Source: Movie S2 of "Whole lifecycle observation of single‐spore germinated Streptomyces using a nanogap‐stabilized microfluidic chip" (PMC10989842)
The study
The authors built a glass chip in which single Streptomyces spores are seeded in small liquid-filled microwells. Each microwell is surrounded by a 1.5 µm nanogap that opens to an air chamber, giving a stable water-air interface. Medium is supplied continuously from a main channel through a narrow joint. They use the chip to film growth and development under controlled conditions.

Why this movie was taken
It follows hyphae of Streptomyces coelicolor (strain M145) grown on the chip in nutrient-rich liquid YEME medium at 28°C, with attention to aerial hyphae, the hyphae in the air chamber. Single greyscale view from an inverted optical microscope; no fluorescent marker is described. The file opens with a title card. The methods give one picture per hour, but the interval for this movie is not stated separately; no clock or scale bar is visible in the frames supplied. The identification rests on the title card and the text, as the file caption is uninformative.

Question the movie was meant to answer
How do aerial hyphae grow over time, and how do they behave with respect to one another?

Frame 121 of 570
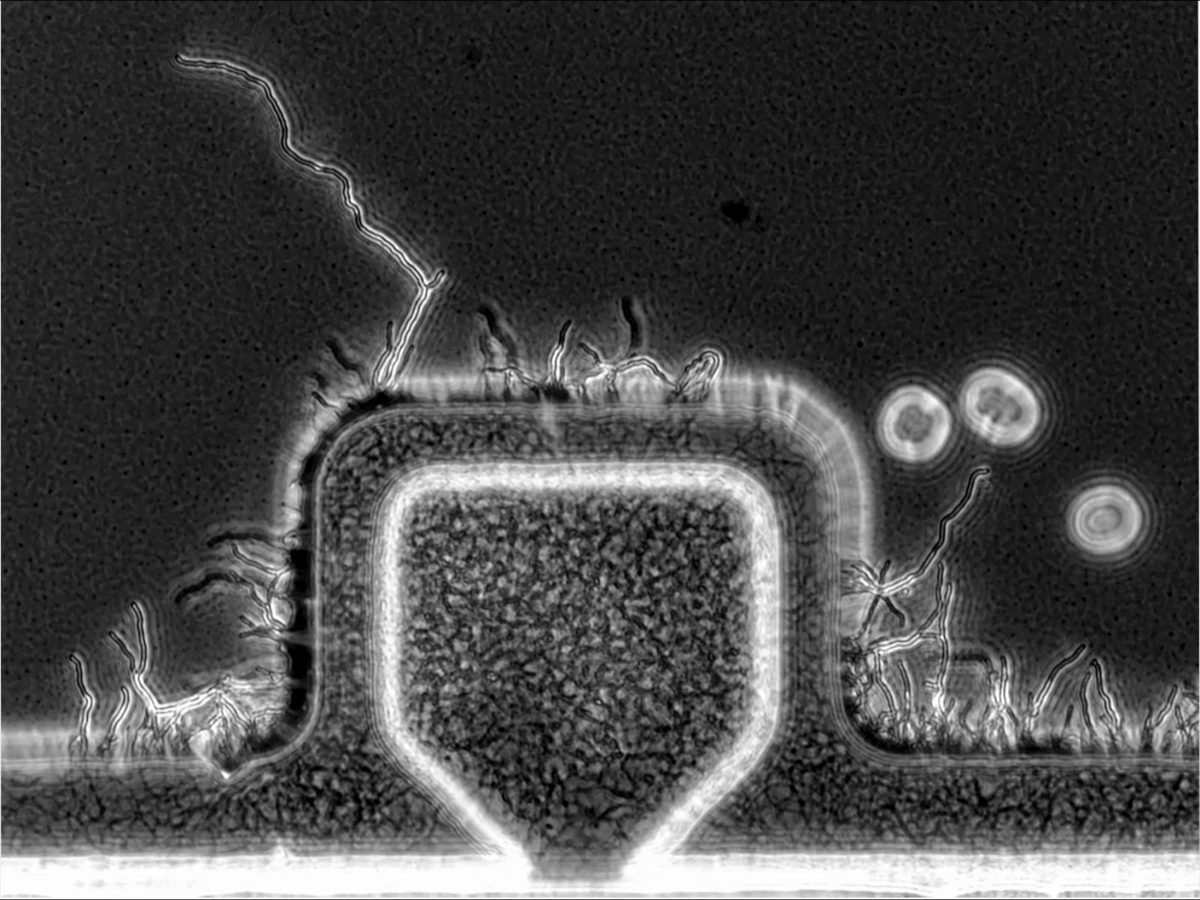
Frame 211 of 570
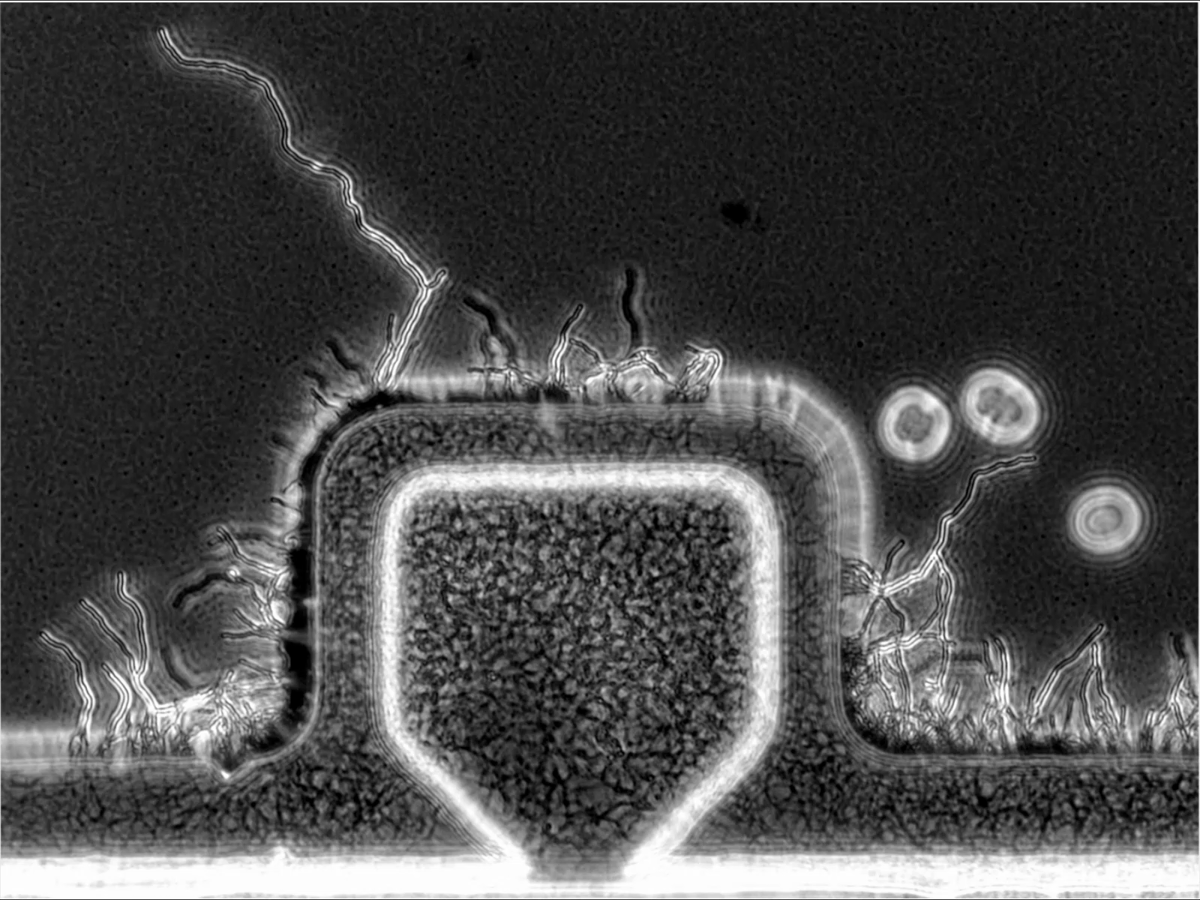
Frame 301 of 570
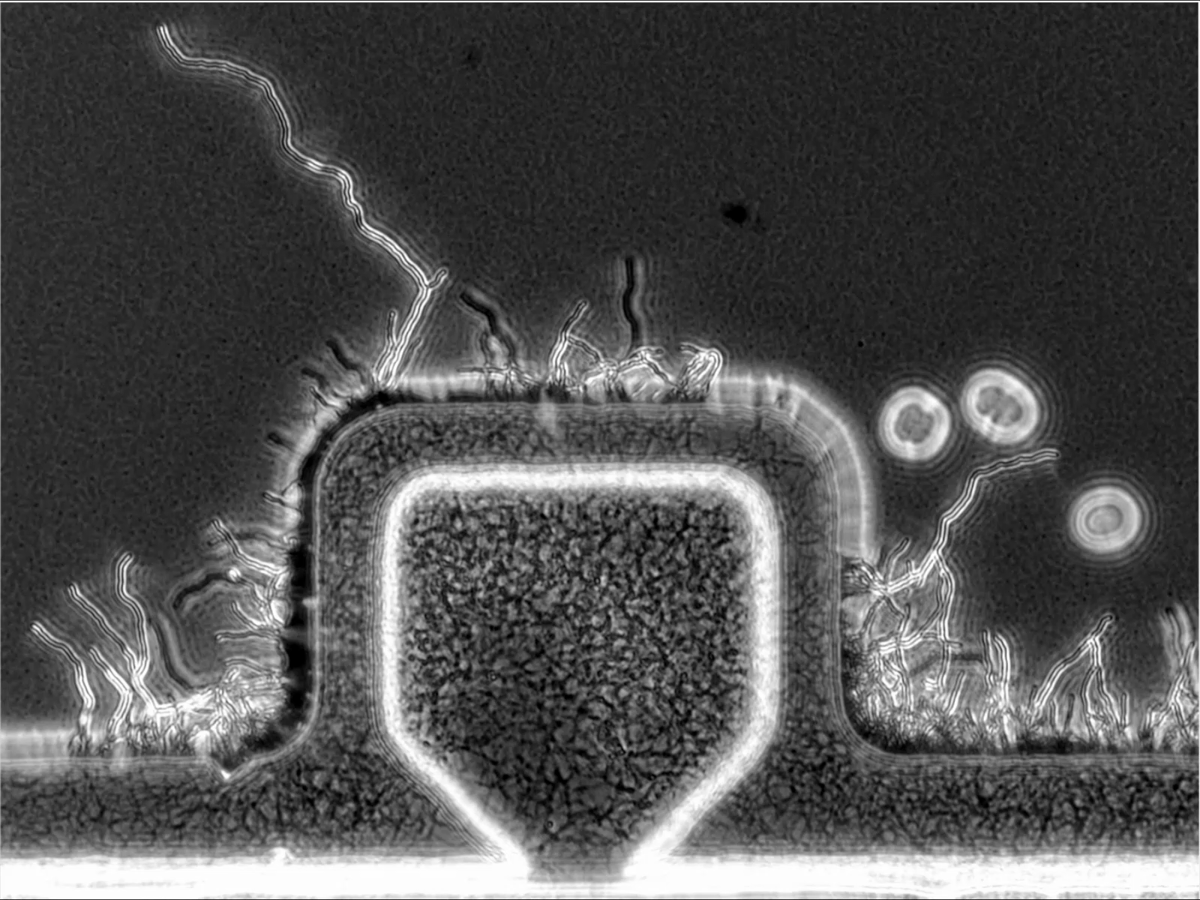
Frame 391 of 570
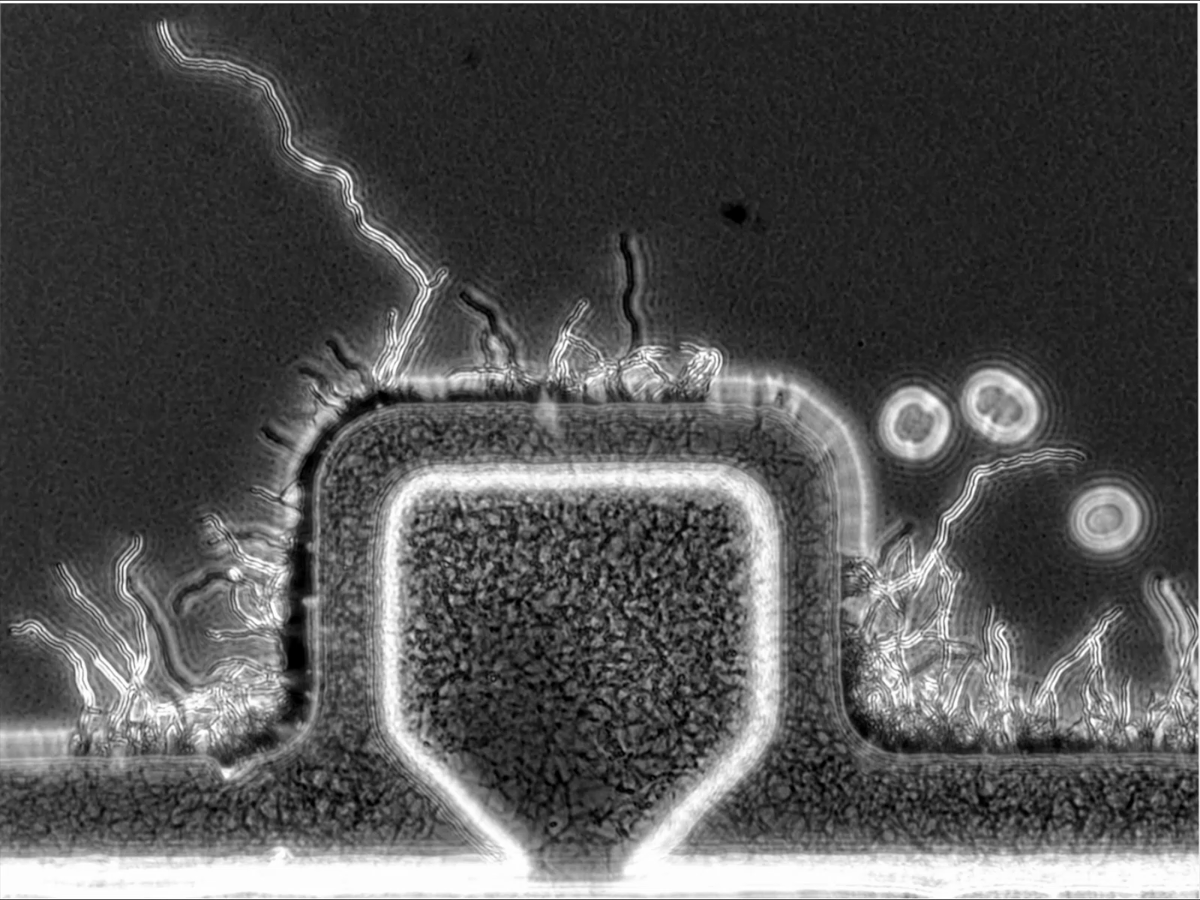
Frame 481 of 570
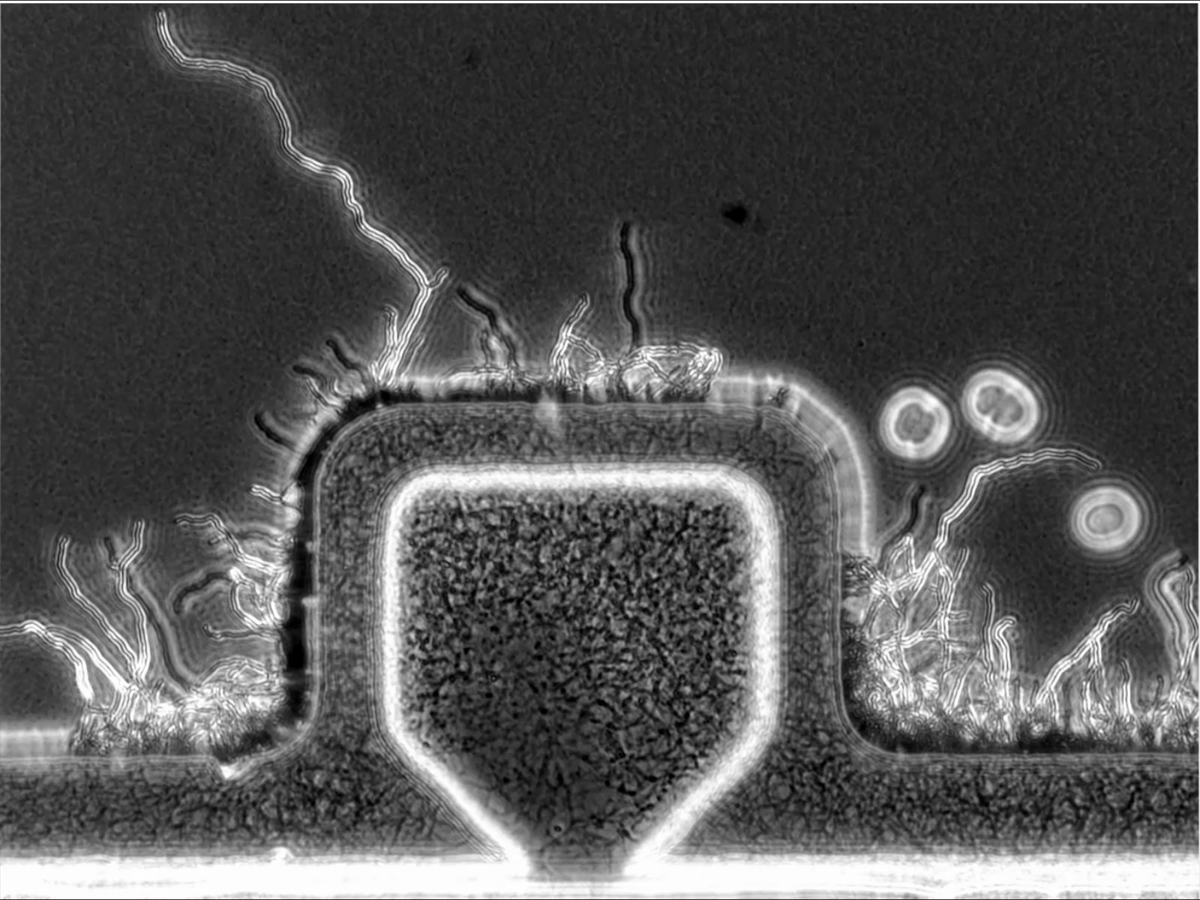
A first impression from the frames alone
Successive tip-to-flank arrests build a lasting three-hypha chain while the last hypha keeps growing. Seen: one hypha ends on a second by 151, the second ends on a third by 241, and the third extends on to 541 while both junctions hold. Inference: arrest affects the arriving tip and not the contacted hypha, as in tip-to-side fusion, but also as in simple blocking with adhesion. Hyphal fusion is not a standard part of Streptomyces growth, so the test matters.

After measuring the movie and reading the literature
Bacterial filaments often stop where they meet neighbours
In a Streptomyces colony growing into air, one filament stops at a second and the second stops at a third, which keeps growing; the source paper already calls such meetings fusion, but nothing in the movie shows whether the filaments join or merely stick together.

Streptomyces hyphae grow at their tips, so what a tip does on meeting another hypha matters. What the movie cannot answer comes first: it has no depth information and no marker, so neither fusion nor adhesion can be tested. It also has only 16 distinct images, each held for about 30 frames, with drift under one pixel.

The reported chain is real, in 2 of 2 contacts. The first hypha is free at 121 and ends on the second at 151. The second lies just below the third at 211 and has met its flank at 241. Nothing emerges beyond that contact, and the third hypha keeps its line spacing. The second junction moves at most half a pixel to 541; the first moves about a pixel as new hyphae crowd it.

Against a simple reading, the segment above the first junction is far brighter than those below, so which hypha forms it is uncertain. The third hypha slows when reached, to 1.3 and 0.4 micrometres per image, then recovers to about 3; uncontacted tips pause as much.

I then counted the other meetings I could find. Of ten in this field, six stop, two continue on the far side and two are unclear. The count is by eye and not exhaustive, and the two continuations might be new branches. One pair of stops at the upper left looks like a second chain. Stopping is therefore common but not a rule. Movie S1 gave no clear repeat in the region examined.

The best reading is blocked tips held by adhesion, about 55 percent; true fusion, overlap in depth, and stacked growth get about 15 percent each. Matrix-driven sticking is documented for Streptomyces in liquid culture, but adhesion was not measured here. Brightening that spreads from some junctions is no evidence of exchange, since uncontacted hyphae brighten too.

The source paper already claims the phenomenon. Its text describes tip-to-tip and tip-to-side fusion, and Fig 3D circles the first junction of this chain and the upper-left one. Its times imply about 10 minutes per image, not the hour in Methods. Fig 2 shows only the chip. What is left as new is small: the second contact, the chain, the target's continued growth, and the meetings that do not stop.

The observation is accurate, but it leaves the published word fusion untested. Two mixed fluorescent strains, or tomography of a junction, would settle it.

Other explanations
1. True anastomosis (authors' reading), about 15%. For: the authors name it and cite S. scabies; 6 of 10 meetings stop. Against: 2 of 10 continue, and the paper gives no marker, section or exchange. Not tested. Brightening that spreads from some junctions is not evidence, since uncontacted hyphae brighten too.

2. Overlap at different depths with coincidental stop, about 15%. For: no focal stack; blurred hyphae pass others; 2 of 10 meetings continue. Against: hyphae are similarly sharp at both contacts, and 6 stops at a partner are unlikely by chance.

3. Tips grow on stacked with the partner, about 15%. For: contrast above contact 1 jumps to about 135 grey levels against about 55 below it (frame 181); owner of that segment uncertain; one pair at the left seems to run together. Against: line spacing stays about 4 px and single hyphae elsewhere reach 100-120 grey levels. Weaker for contact 2, where H3's contrast rises only gradually, from about 60 to 100 by 361.

4. Contact slows the target: not supported; H3 did slow (1.3, 0.4 um) but uncontacted tips paused as much.

5. Splice, drift or display artefact: rejected; a display-wide brightness step at 301 does not move the lines.

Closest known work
Nearest, opened: PMC10989842 (source). Same corner, same first junction and a second one, called fusion. Left as new: only contact 2, the serial arrangement, and the target's continued growth, plus 2 of 10 meetings that do not stop.
PMC5972031 (passages opened): hyphal aggregation through PNAG in liquid culture, with cell-wall fusion listed among factors in pellet architecture; no aerial hyphae and no tip stop.
PMC5958208 and PMC4391728 (openings only): pellet aggregation.
PMC3068686 and PMC7035296 (openings only): fungal fusion.
The S. scabies report cited by the authors was not found and not read.

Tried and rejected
Contact-specific slowing of H3: uncontacted tips pause equally. Brightening as a sign of exchange: also seen without contact. H2 running on beside H3: no doubling of spacing. Stopping as a rule: 2 of 10 meetings continue, 2 unclear. Sideways pulling of H3: no clear shift. Automatic tip tracking by contrast threshold failed (jumps), so positions were read by hand. Not possible: depth, marker exchange, wall section, pull test.

